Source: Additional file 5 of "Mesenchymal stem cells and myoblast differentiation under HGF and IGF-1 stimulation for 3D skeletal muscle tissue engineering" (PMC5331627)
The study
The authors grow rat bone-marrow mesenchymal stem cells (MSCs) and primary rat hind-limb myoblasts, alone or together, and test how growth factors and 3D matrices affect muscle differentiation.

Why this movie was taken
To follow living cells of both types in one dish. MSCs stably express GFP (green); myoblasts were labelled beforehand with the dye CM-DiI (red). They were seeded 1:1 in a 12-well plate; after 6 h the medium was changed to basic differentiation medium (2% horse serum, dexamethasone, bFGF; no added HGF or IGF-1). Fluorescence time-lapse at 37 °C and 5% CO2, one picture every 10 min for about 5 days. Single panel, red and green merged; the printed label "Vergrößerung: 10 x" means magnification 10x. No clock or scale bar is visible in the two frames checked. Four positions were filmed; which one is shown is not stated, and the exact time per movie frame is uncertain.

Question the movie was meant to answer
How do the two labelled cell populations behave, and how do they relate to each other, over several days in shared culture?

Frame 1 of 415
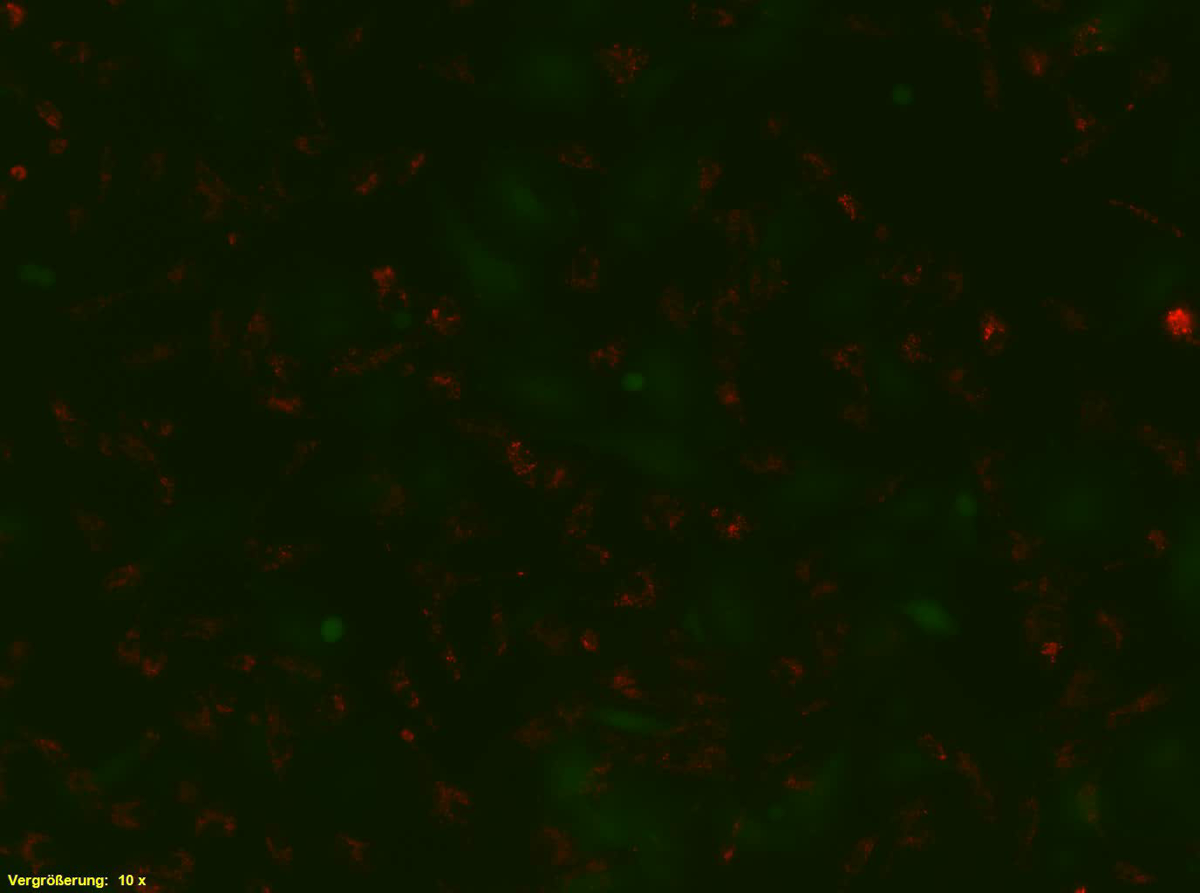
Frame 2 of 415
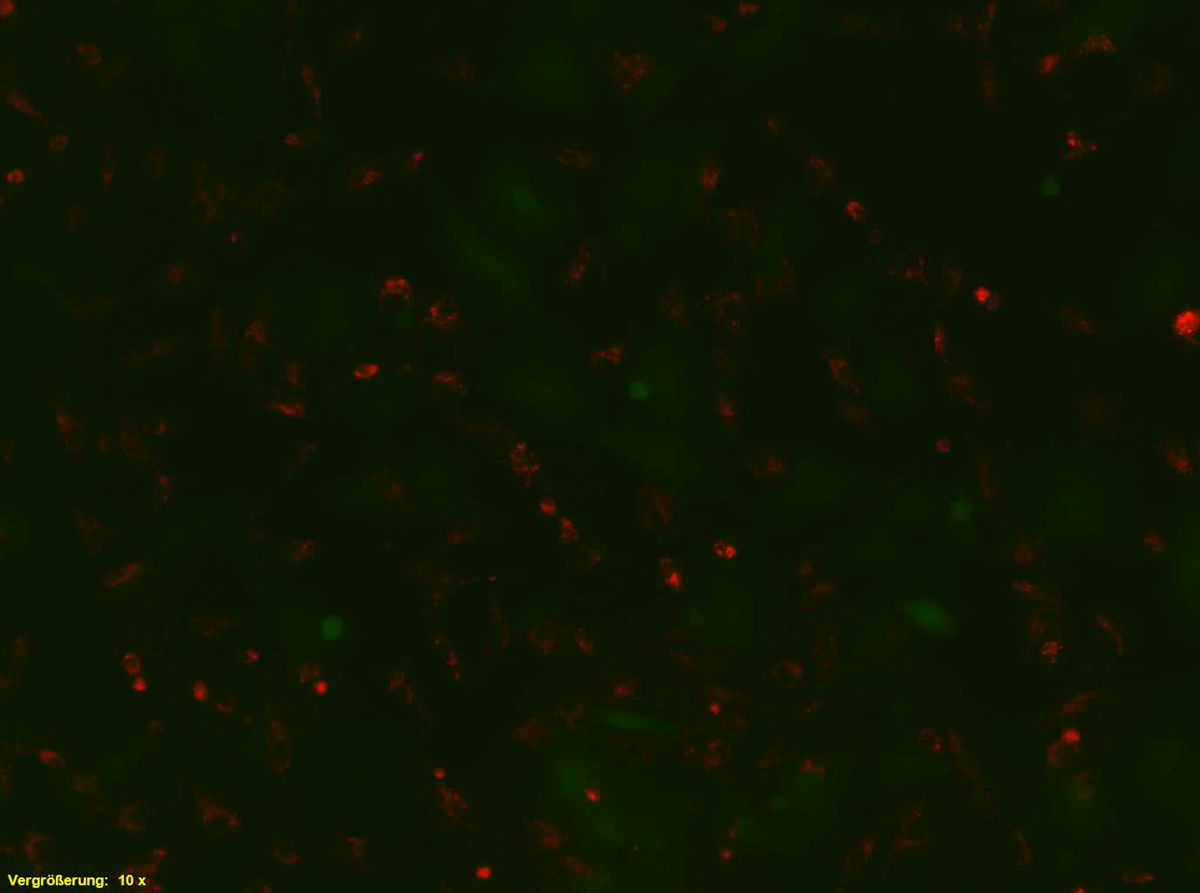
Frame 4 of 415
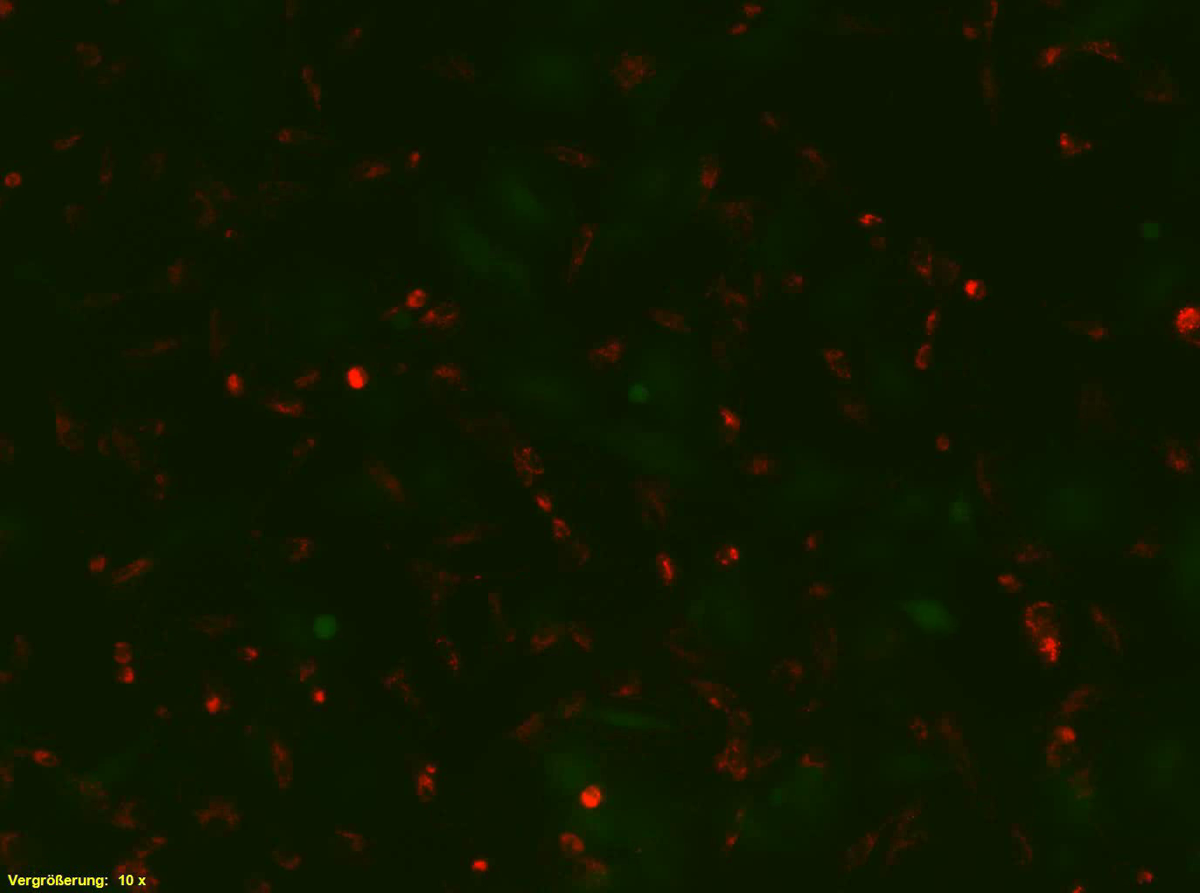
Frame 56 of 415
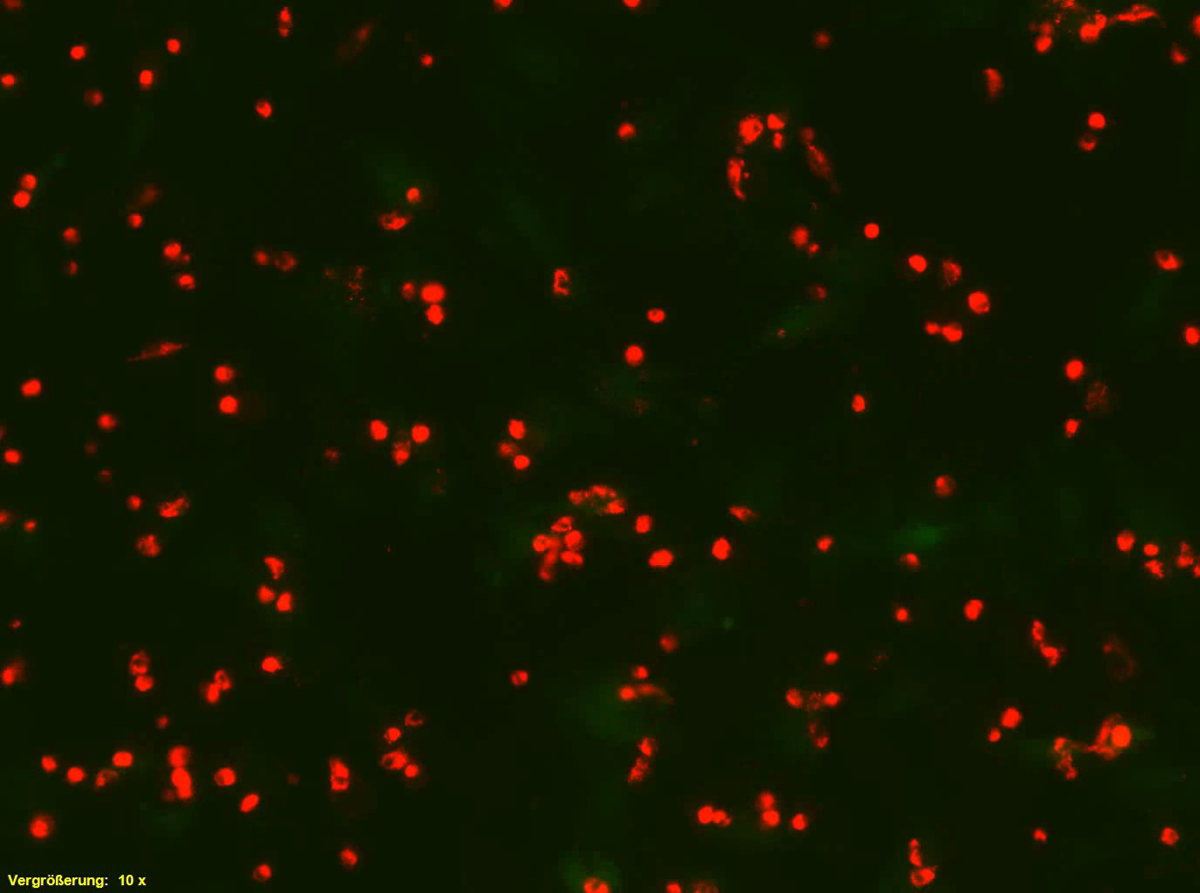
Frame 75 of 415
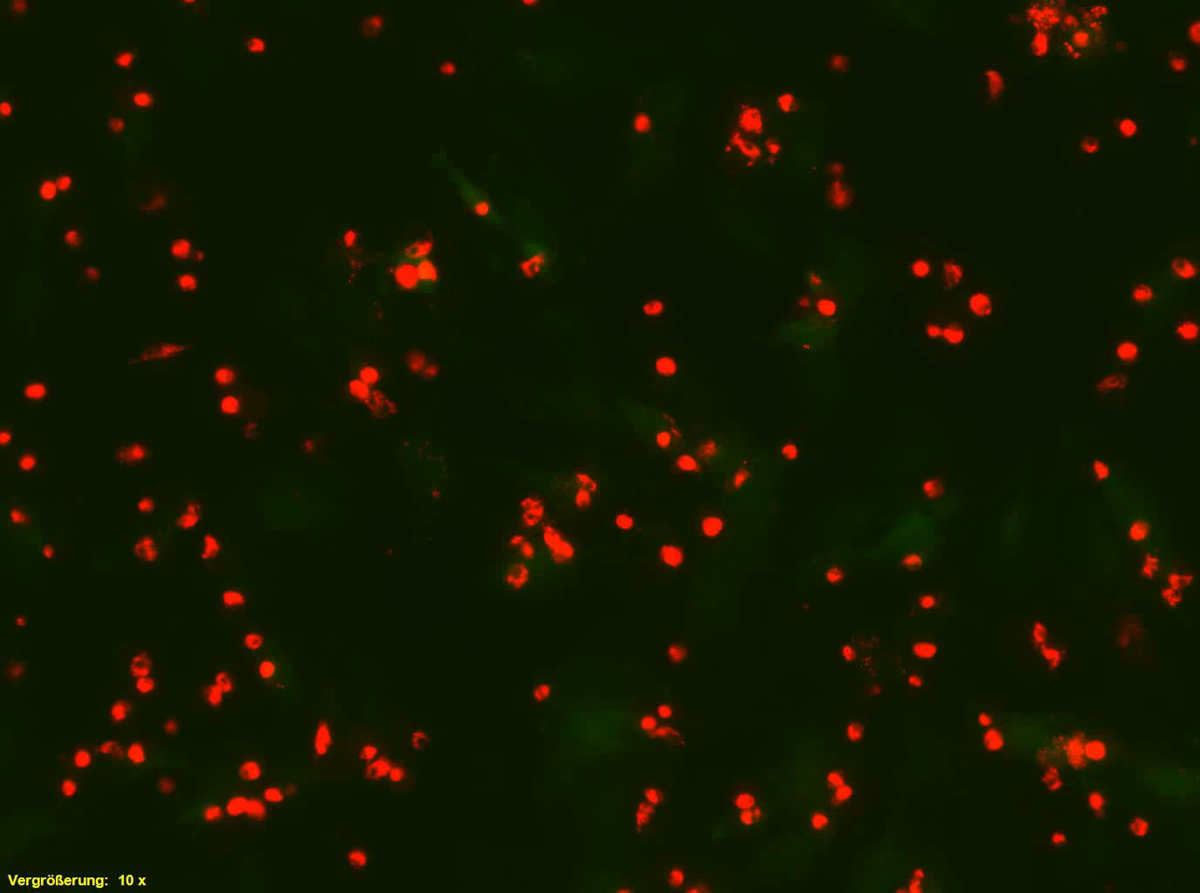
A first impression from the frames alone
Myoblasts, but not neighbouring MSCs, lose spreading almost together and do not recover. Spread, grainy CM-DiI myoblasts become compact bodies within a few frames (notes: about 30 at frame 4, over 100 at frame 12), while flat MSCs in the same medium and light stay spread and then divide. Most bodies are still compact at frame 415, too long for mitosis. A medium effect common to both cell types is therefore not enough. Inference: CM-DiI could sensitise labelled cells to light, or primary myoblasts could be more vulnerable to detachment or death in low serum. Either would undermine this dish as a test of myoblast differentiation.

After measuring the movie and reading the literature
Dye-labelled muscle cells collapse as filming starts
Soon after filming starts, most of the red-dyed muscle precursor cells in this one field turn from flat, grainy cells into bright, mostly compact bodies, while most of the green stem cells that can be judged stay flat; whether the red cells die, and whether light acting on the dye is to blame, is untested.

No control in this movie separates cell type from dye, or dye from light, and no marker reports death. What follows is therefore a firm description with an open cause.

The film opens on flat cells: faint green stem cells and, between them, spread muscle precursors with red dye in grains. Bright compact red objects are 1 of 202 at frame 1, 61 of 149 at frame 6, 81 of 142 at frame 12, 108 of 145 at frame 24 and 121 of 150 at frame 55. By eye the cells draw in where they stand. The burst has a long tail, about half the bright objects are not round at frame 12, and 29 of 150 remain dim at frame 55. Area in 17 back-tracked cells did not fall, probably because thin edges are clipped to black, so loss of spreading is judged from shape.

Background, registration and green level are steady. Green cover holds at 0.20-0.24 to frame 55, then rises to 0.645 at frame 177. Of about 21 green cells judged flat at frame 1, one was compact at frame 12; about 7 of 28 were already round or compact. The contrast between cell types is real, but not absolute.

Recovery was rare among bodies that could be followed: 1 possible re-spreading in 50 resolved fates. But 135 of 185 bodies were lost to tracking, so 'do not recover' holds for the population, not proven cell by cell.

Acute injury, probably death, is my preferred account (about 70%). CM-DiI phototoxicity is one leading cause (about 40%): collapse begins with the first pictures, and a related dye kills illuminated cells. Fragile, recently plated myoblasts are about as likely. Against light: DiI-labelled stem cells survived 72 h of filming elsewhere, the tracked-cell dose test was not significant, and the authors' own undyed-by-CM-DiI control culture shows six compact cells at 14 d, though fixed and much later.

The paper, in the text read, does not mention the collapse and offers the movie as a sign of fusion. In one event, a dividing green cell has red bodies attached and its daughters carry them. That one event, and known dye transfer from DiI-labelled cells, make double label alone weak evidence of fusion in this field; they do not disprove fusion, nor touch the fixed MyHC2 images.

Verdict: a useful caution about one filmed field, of a known kind. Labelled dark, unlabelled illuminated and swapped-label wells with a viability dye would settle it.

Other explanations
1. Vulnerable primary myoblasts without light (handling, recent attachment, dye-loading stress, low serum): about 35-40%, not distinguishable from phototoxicity here. For: confounding of dye and cell type. In the authors' fixed control-medium co-culture at 14 d, all six cells in Fig. 5 have small, compact bodies, although fixation, stain, time and low density differ. Against: the field is nearly all spread at frame 1; Fig. 4 shows elongated MyHC2-positive cells at 7 and 14 d, under HGF.
2. Living retraction with dye gathered near the nucleus: about 15-20%. For: no phase contrast; thresholded area did not fall in 17 tracked cells; bodies move, although MSCs carry some. Against: bodies become rounded and fragment, few if any re-spread (1 possible of 50 resolved).
3. Mitosis: below 2%; far too many and lasting.
4. Focus, drift or display scaling as the whole effect: below 3%; it may contribute to brightness.
5. Floating cells settling: minor; conversion in place is visible.
6. Fusion with MSCs (authors' reading of double label): does not explain red cells changing away from MSCs.

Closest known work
Nearest: PMC8161535 (opened). A Cy3-type mitochondrial cyanine killed all green-illuminated HeLa cells in 5 min; undyed cells tolerated the tested illumination. Same: cyanine-dependent light damage. Differs: mitochondrial dye, intense continuous light. What is left as new is only an uncontrolled candidate case: CM-DiI-labelled primary myoblasts beside unlabelled GFP-MSCs.
PMC10353338 (opened): DiI is punctate, kept by dead cells and can transfer. Differs: tumour xenograft, no acute collapse.
PMC3398011 (opened): DiI-MSCs with C2C12, 72 h at 1 frame/min, MSCs proliferated slowly. Counter-example; label on the other cell type.
PMC4279147 (opened): DiD did not raise ROS or apoptosis in MSCs; argues against dark toxicity of a related dye.
PMC8718804 (opened): blue light slows GFP-expressing PC3 cells; graded, not selective.

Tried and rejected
Measurements against or not for the reading: (a) forward tracking from grainy cells, only 45 of 217 tracks reached conversion; (b) back-tracking kept 18 cells, some jumping to neighbours, and area did not fall in 17; (c) dose test p=0.19 in tracked cells, p=0.09 in forward tracks; positive versions are threshold-biased; (d) no spatial pattern (x, y, radius all p>0.39), neighbours not clearly synchronous (6.72 vs 7.73 steps, permutation range 6.61-8.91); (e) 135 of 185 bodies lost in the re-spreading test, 1 possible re-spread; (f) about 7 of 28 green cells already round or compact at frame 1 and many windows faded by frame 24, so the MSC control is good for area, weaker per cell; (g) Fig. 5 shows compact cells without any CM-DiI. Nearest-neighbour displacement is ambiguous, so immobility is not claimed. Four phototoxicity searches and one on lysosome rupture found no report of this exact event.

